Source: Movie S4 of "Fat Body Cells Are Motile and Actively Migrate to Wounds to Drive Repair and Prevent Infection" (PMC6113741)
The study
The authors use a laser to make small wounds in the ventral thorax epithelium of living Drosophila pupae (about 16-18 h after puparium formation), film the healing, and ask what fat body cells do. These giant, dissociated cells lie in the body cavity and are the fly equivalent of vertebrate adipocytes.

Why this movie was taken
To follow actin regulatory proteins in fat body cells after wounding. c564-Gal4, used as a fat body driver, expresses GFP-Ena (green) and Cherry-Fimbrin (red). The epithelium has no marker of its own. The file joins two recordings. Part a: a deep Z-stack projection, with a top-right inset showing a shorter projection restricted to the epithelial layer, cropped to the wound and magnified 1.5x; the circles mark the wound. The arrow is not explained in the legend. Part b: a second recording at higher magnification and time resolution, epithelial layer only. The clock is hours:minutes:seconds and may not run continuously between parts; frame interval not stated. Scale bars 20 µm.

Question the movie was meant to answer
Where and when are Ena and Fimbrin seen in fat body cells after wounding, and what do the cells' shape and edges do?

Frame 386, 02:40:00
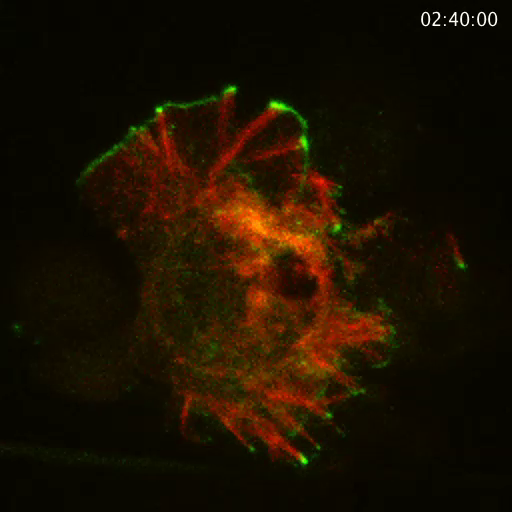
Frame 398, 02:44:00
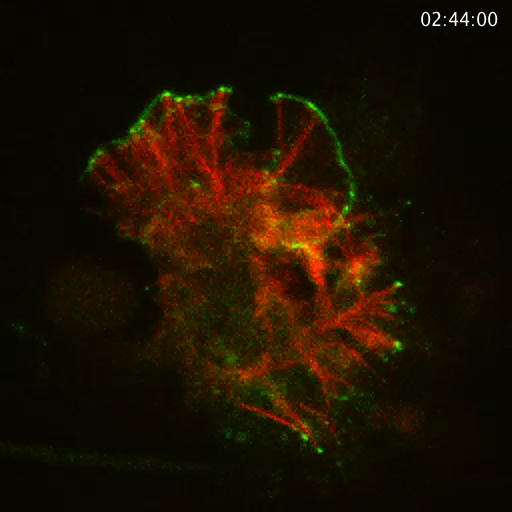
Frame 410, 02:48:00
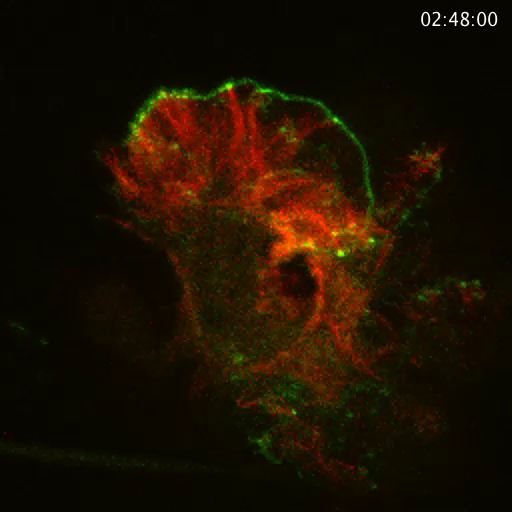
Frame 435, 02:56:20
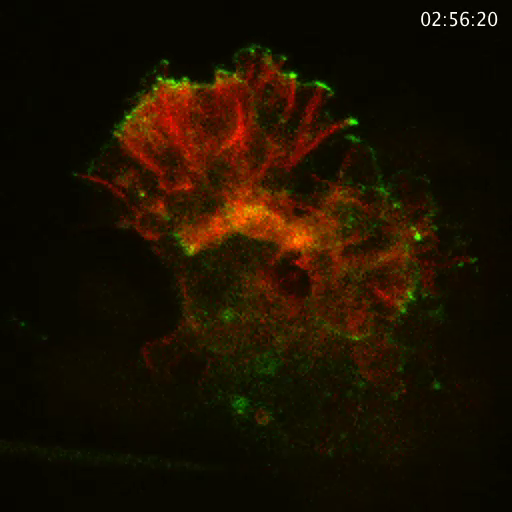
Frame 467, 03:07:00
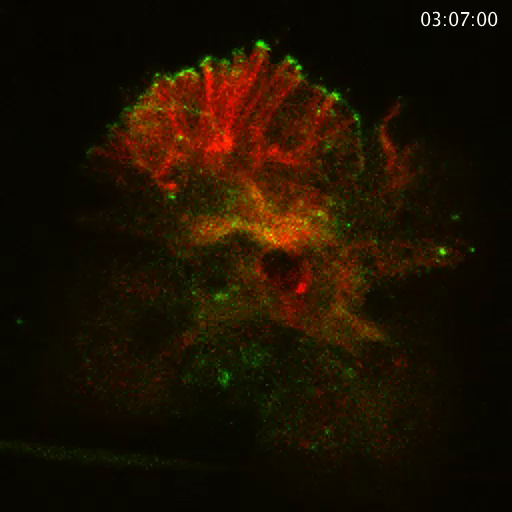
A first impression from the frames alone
A free-floating fat body cell becomes a polarised, substrate-bound cell with a crawling-type layout. Seen: protrusion starts on several sides, then concentrates into one radial fan with Ena-tipped ribs. A transverse Ena/Fimbrin arc lies behind it, and the opposite and lateral borders thin, withdraw and become concave. Known: fat body cells have been described as swimming without adhesion, using actomyosin waves. Inference: once attached, the cell may switch to lamellipodial, adhesion-based crawling, or use that machinery to leave the wound. This would mean one giant cell can use two motility modes.

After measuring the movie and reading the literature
Fat cell's wound-sealing fringe becomes one-sided
In one filmed fly wound, the thin actin-rich edge of a fat cell plugging it goes from several sides to mainly one fan while its contents creep about 3 µm toward the fan, but adhesion and crawling were not tested, and the one departure we could follow elsewhere went away from the last fan.

Crawling by fat body cells is not shown here. It would need adhesion markers, force or knockdown tests and the whole cell followed to release; part b has none of these. In the one departure that could be followed in the movies opened (S5), the cell went away from its last fan.

Fat body cells are giant adipocytes that swim in the body cavity. The source paper already reports that they swim without lamellipodia and form them at the wound, as a seal kept until closure. The first reader asked whether such a cell then becomes polarised and crawls.

The polarised picture is real in this one recording. Until about frame 375, Ena-marked edges are shared between the upper and opposite sides (0.38 and 0.41); by frames 396-467 the fan holds 0.56-0.58 and the opposite side about 0.20. The front advances about 2.8 µm, an Ena-rich arc lies behind it, and the rear and left borders withdraw. The right side does not, and the cell was equally one-sided while first spreading. Rib texture moves rearward, at an unresolved speed.

Does the cell follow its fan? Granules inside this cell moved about 2.7 µm toward it in 19 minutes, against a nearly still cuticle bristle. A purely static seal did not predict this, and it keeps weak pulling open. It is about twenty times slower than swimming, and the cell's outline is outside the stack.

Two other movies can test one-sidedness, one wound each, and both end one-sided. In S5, lamella polarity around the wound goes from 0.18 to nearly 1.0; the fringe becomes paddles on stalks at lower left while the body shifts right and up. In S9a it goes from 0.19 to 0.56, on little remaining signal, after also starting one-sided. S5 is not clean: its body is fading, so distance is uncertain, and shortly before, a fan pointed roughly in the exit direction, perhaps partly from another cell.

Figure 1I times departure with closure, within which part b's 124-187 minutes falls. My reading is therefore a sealing lamellipodium becoming one-sided as the wound closes (about 55%). That cause is inferred: part b has no epithelial marker, and its dark pore also moved. Crawling is about 15%; a second cell or loss of focus are not excluded.

What is left beyond the paper is the late one-sided phase and the small creep, in one cell. A membrane label, an epithelial marker, talin and a full-depth stack to release would decide.

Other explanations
(A) Adhesion-based crawling of the whole cell (about 15%). For: granules moved about as far as the front (2.7 against about 2.6 µm in 19 min), roughly the same way; rib texture moves rearward; the pore moved the same way too. Against: 0.1-0.2 µm/min is about 20 times slower than the paper's 2.5-3.5 µm/min; the cell outline lies outside the epithelial-layer stack; the left border moves opposite to the granules; recording ends before release; S5 departure is away from its last fan (1 of 1). No adhesion marker.
(B) Fan and vacated flank belong to different cells, or a neighbour presses in the flank (about 15%). For: dim round bodies abut the left and lower sides; cells co-operate at wounds. Against: red is continuous through the waist; the legend speaks of one cell. No membrane label, so not excluded.
(C) Focus or tilt removes the rear from the thin stack (about 10% as sole cause, likely contributes). For: the lower region becomes dim granular cytoplasm. Against: individual rear protrusions retract in the kymograph.
(D) Fan belongs to a haemocyte (about 5%). Against: the fan joins the large contact through the waist.
Caveat: GFP-Ena overexpression may exaggerate ribs; Ena overexpression increases bundling and protrusion in macrophages (PMC6432709).

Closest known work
Nearest: PMC6113741 (source; opened). Same: swimming cells make Ena/Fimbrin lamellipodia only at the wound. Left as new: the late one-sided phase and the small creep, in 1 recording.
PMC12148041 (opened in passages): same cells in unwounded pupae swim by actomyosin waves at about 3 µm/min in head and thorax, without lamellipodia, needing Rac1 and Arp2/3. No wound-attached state in the passages read.
PMC6432709 (opened in passages): fly macrophages have Ena at the lamellipod edge and bundle tips and crawl; same actin layout, other cell.
PMC3770602 (abstract only): amoebae swim and crawl, so two modes in one cell type are known.
PMC4328143 (abstract only): zebrafish progenitors transform reversibly into stable-bleb cells.

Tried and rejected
Part-a lamella against body: not used; a fixed red object near (119,143) dominates the late inset and cells overlap. Pore template tracking jumped and was replaced by a dark-region centroid. Part-b red-mask centroid: measures the contact patch. Rib speed: depends on frame lag. Kymograph slope gave 0.24-0.30 µm/min rearward, also not used for speed. Arc centroid jumps with brightness, so no claim. Bristle fit failed in a check, redone in checks. The single S5 body track in a check (about 9 µm) was replaced by three thresholds, which show the distance is not firm. Four searches found no paper on crawling fat body cells.

